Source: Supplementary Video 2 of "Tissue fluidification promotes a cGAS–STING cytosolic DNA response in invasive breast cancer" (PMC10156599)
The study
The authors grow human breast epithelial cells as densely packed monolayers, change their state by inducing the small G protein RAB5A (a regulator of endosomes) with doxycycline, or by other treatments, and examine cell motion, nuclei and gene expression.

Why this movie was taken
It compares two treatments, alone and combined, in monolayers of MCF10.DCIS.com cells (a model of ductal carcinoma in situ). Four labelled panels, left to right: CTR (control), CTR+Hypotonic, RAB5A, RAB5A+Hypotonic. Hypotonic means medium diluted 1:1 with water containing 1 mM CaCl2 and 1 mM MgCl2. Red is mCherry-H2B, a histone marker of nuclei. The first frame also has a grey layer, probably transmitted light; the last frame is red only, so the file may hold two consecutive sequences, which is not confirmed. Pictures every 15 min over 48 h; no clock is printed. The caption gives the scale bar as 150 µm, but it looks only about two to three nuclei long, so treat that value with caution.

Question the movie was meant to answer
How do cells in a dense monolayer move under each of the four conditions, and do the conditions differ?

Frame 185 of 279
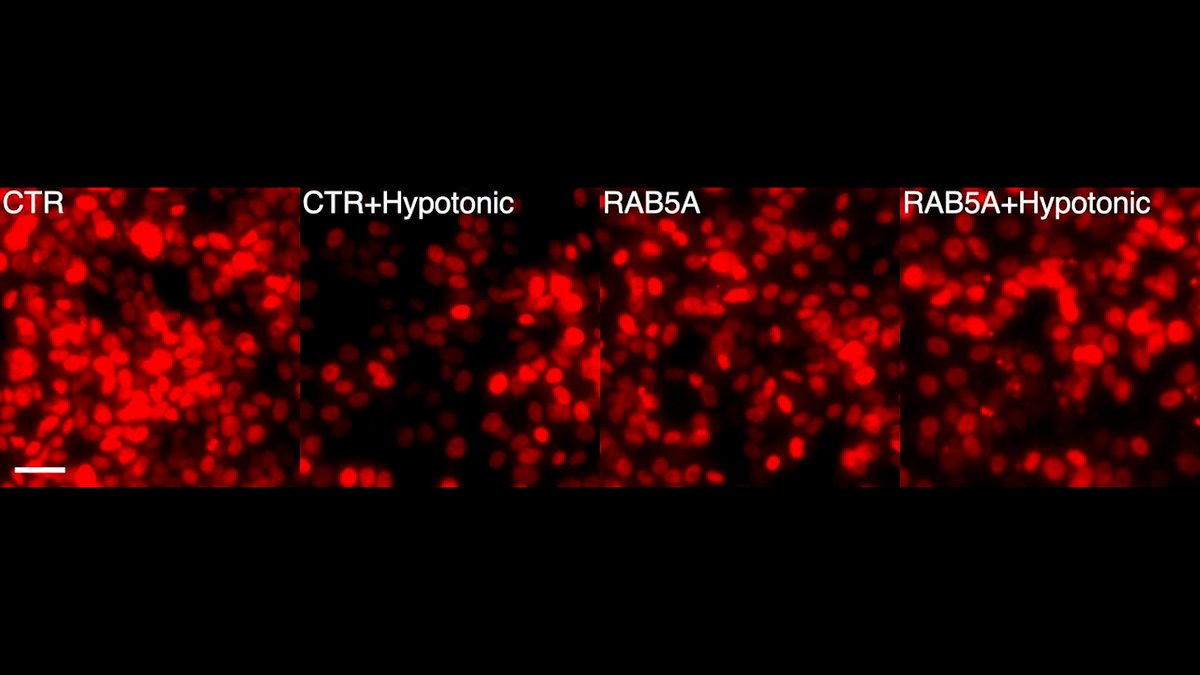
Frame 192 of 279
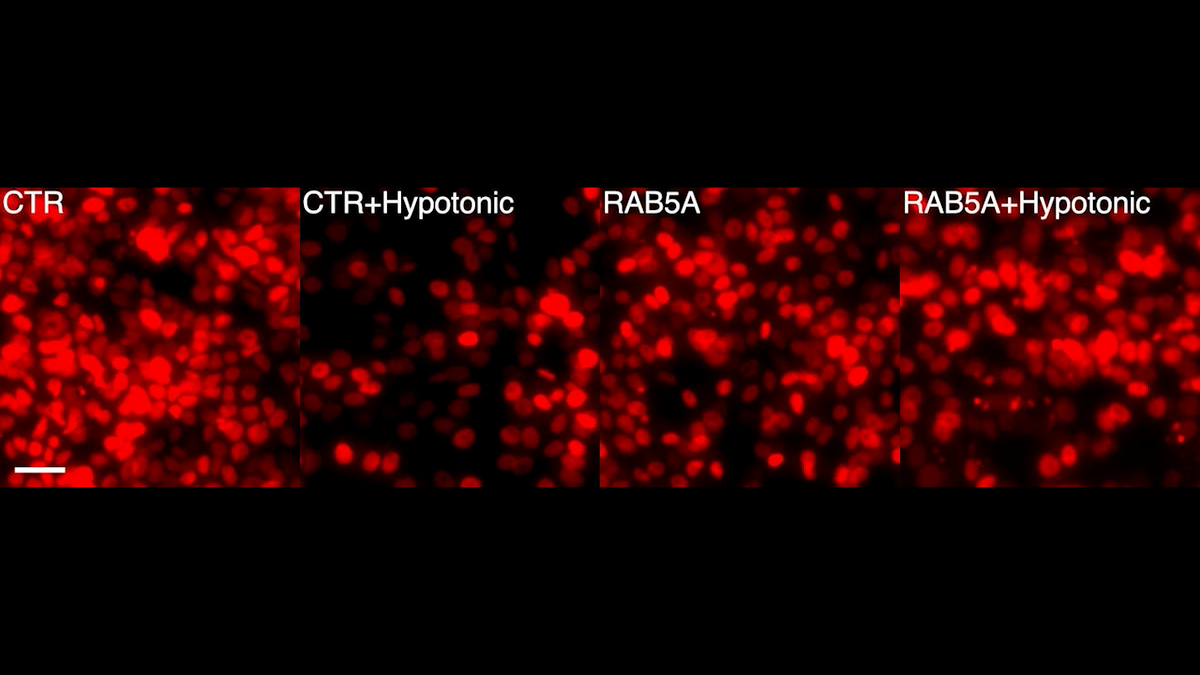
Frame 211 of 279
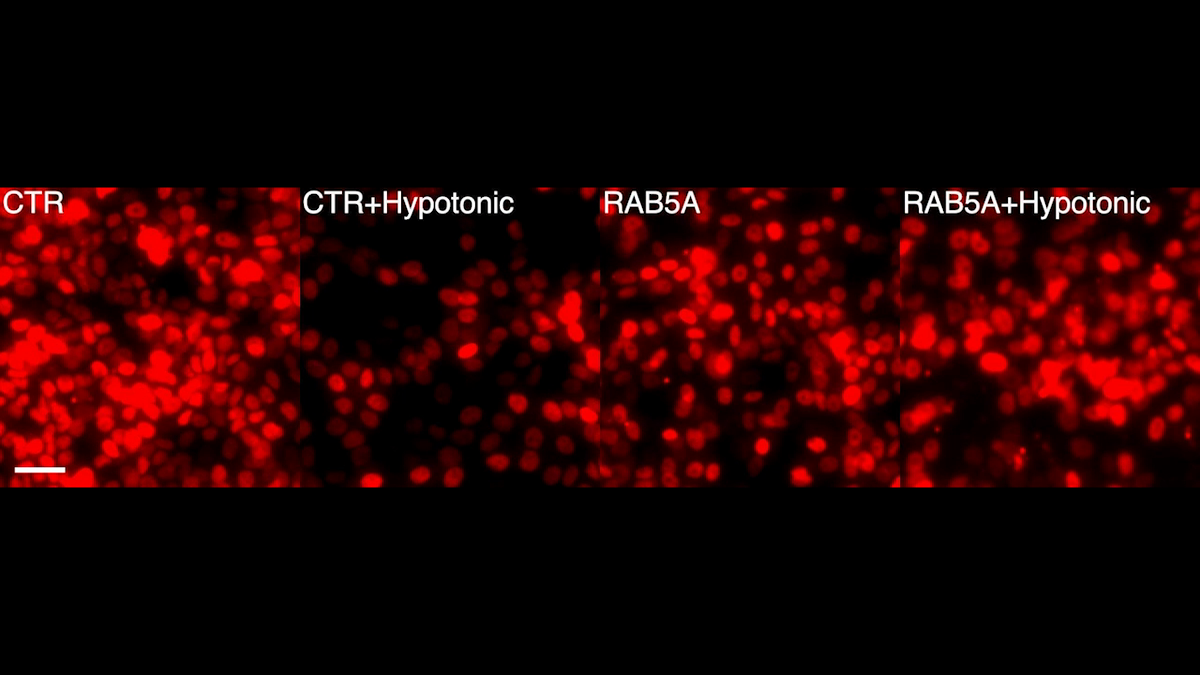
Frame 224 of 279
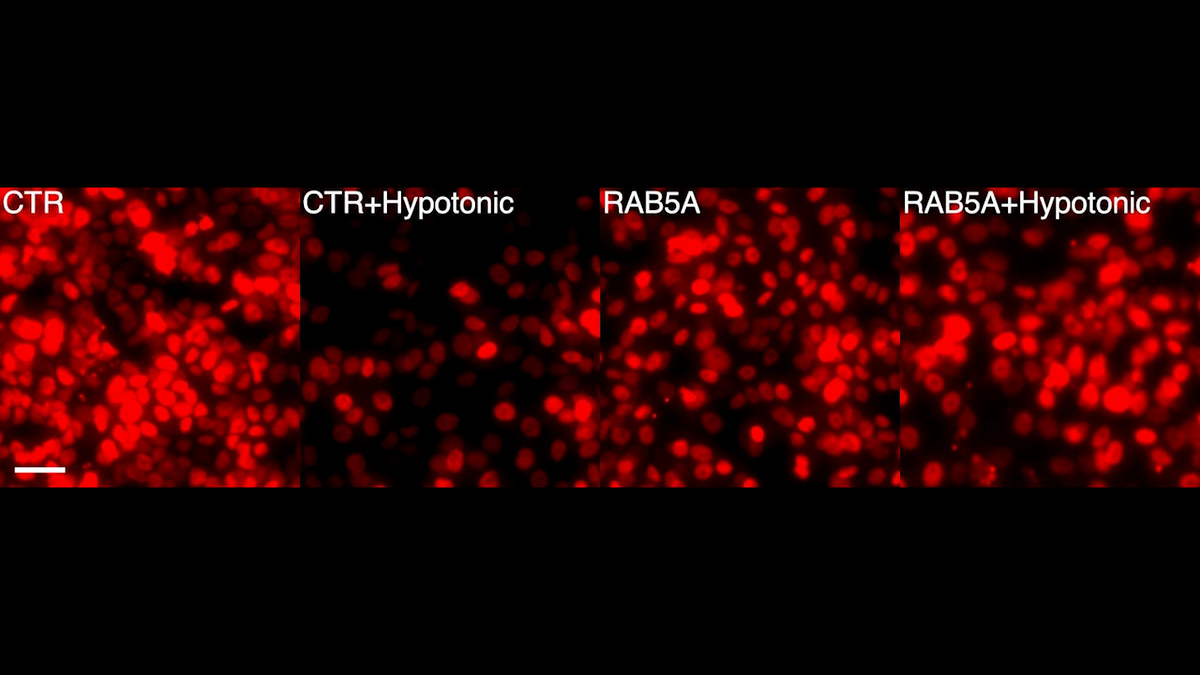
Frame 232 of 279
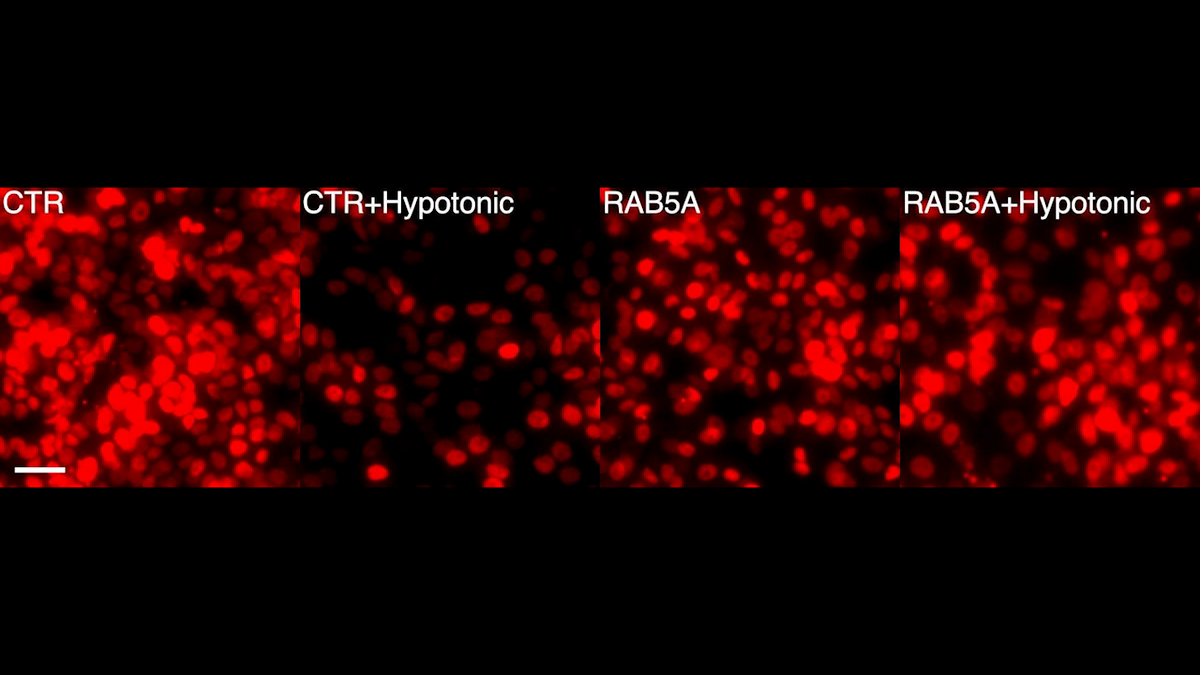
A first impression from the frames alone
Small H2B bodies travel at the edge of intact bright nuclei, like nuclear buds or micronuclei. Seen: a bright nucleus carries a small knob at about frames 185-192 (tadpole outline at 190), and similar knobs sit on bright nuclei at 211-224. A second example, a round speck beside a bright nucleus, keeps company with it at 246, 247, 254 and 258 while both move. Frame 49 onward is 12.5 min per frame, so the second association lasts roughly 2.5 h. My notes called such bodies apoptotic fragments, but the nuclei beside them look intact and do not condense. Established: strained or tense nuclei can herniate chromatin or form micronuclei, and ruptured ones can expose DNA to cytosolic sensors such as cGAS. Inference: fast squeezing between neighbours, perhaps with osmotic tension, could deform nuclei enough to do this, which would link tissue flow to nuclear damage and changed gene expression. Overlap with engulfed debris is a strong alternative.

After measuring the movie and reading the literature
Loose nuclear specks mimic buds on living nuclei
Small bright histone-labelled specks do travel beside intact nuclei for hours, but most appear among other small specks and some drift across a nucleus and out again, so they are more likely loose nuclear debris than buds squeezed out of living nuclei.

The reader saw small histone-labelled bodies travelling at the edge of intact nuclei and suggested buds or micronuclei made by squeezing and osmotic tension. The bodies are real. That origin is not supported, but no death marker, membrane or depth is available, so the alternative is inferred too.

The red part holds 192 unique frames over 48 h. The reader's two examples differ. The lobe at 183-195 sits on a clipped nucleus, runs into a neighbour at 193-195 and is gone by 196. Overlap is simplest; a bud is not excluded.

The speck stays 15-25 px from a bright nucleus from 245 to 269, about 5 h. A darker gap separates them in most frames. It has a sister speck and a fragment nearby, and at 270-272 it becomes a short string that moves to the next nucleus.

To find where such specks come from, I looked back from the start of all 16 tracks of at least eight frames, by eye and not blind. Ten of 16 start among other small bodies or at a lobed cluster. Only two of 16 could be followed to a bright mass coming apart, one of them in RAB5A without hypotonic medium, whose speck then lasted about 9 h. Three of 16 first appear as a knob on an intact nucleus and then come free. In two of these three the speck was already free before the nucleus covered it, so a passing speck reproduces the bud-like picture. The third, 189-197, is unresolved. The remaining three are unclear.

Several measurements are neutral or contrary. Ten of 14 tracks are no brighter than the nearest nucleus, which micronuclei would also give. In two panels, about half of trackable neighbouring nuclei stay together for 4 h, so company says little; that test lacked data in the RAB5A+Hypotonic panel.

Long tracks number 2, 0, 2 and 12 in CTR, CTR+Hypotonic, RAB5A and RAB5A+Hypotonic, and spike-in tests do not explain the excess over the single treatments. With one field per condition this is only a lead.

The paper found unchanged micronuclei in control and RAB5A sheets and supports nuclear rupture; its figure from this movie plots migration only. Published H2B-mCherry blebs are dim, and epithelial cells can engulf dead neighbours. The finding is ordinary. Unsaturated z-stacks with membrane, lamin and caspase labels in all four conditions would decide.

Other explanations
1. Micronuclei from faulty mitoses (about 20% for a given detached speck). For: round, separate, hours beside one nucleus; 10 of 14 measured tracks no brighter than the nearest nucleus; the paper counts several per field; micronuclei usually persist (PMC7502055). Against: clusters in 10 of 16; change of partner in the reader's own example. Test needed, not possible here: lamin or membrane.

2. Nuclear bud or strain herniation (about 5% for specks, 20-25% for attached knobs). For: the 183-195 knob (about 2 h) and the 189-196 knob that is free from 197 are compatible. Against: 2 of 3 knob-then-free tracks were free beforehand; H2B-mCherry in HT1080 blebs is 0.58 of the nucleus (PMC13060922), although clipping weakens this for the knobs. A link to squeezing was not measured.

3. Overlap of a second nucleus or body in a crowded widefield image (about 65% for the 183-195 knob). For: merges with a neighbour at 193-195, gone by 196. Against: it holds its place for about 2 h.

4. Compression or frame artefact: rejected; smooth motion across unique frames.

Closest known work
Nearest: PMC10156599 (source; opened, passages). Same cells; reports nuclear rupture and unchanged micronuclei with RAB5A. Left over: loose specks in Video 2, and their number under hypotonic medium, which I did not find described.
PMC7864402 (opened, passages): epithelial lines engulf dead neighbours; dead cells were added, not arising in a flowing sheet. Engulfment is not shown here.
PMC7502055 (opened, passages): H2B-GFP HeLa micronuclei mostly persist, extrusion rare or never; here bodies come in clusters and one changes partner.
PMC13060922 (opened, passages): H2B-mCherry is reduced in true blebs (0.58).
PMC6695441 (opened, passages): non-professional phagocytosis is general in normal tissue lines.

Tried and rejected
A tophat detector fired on nuclei and rose with crowding (about 55-172 hits per frame); replaced by an isolated-ring detector checked by picture and spike-in. It still takes some small whole nuclei in CTR. The pair-persistence null failed in the RAB5A+H panel itself (72, 20, 9 and 7 pairs), so only CTR+H and RAB5A are used, and only still-tracked pairs count. Brightness ratio as proof of foreign chromatin: dropped, since 10 of 14 tracks are equal to or dimmer than the nearest nucleus. Video 6 as a repeat: rejected, wrong marker. Detectability as the reason for the panel difference: rejected against CTR+H and RAB5A; against CTR it explains a small part (recovery 0.34 vs 0.56).

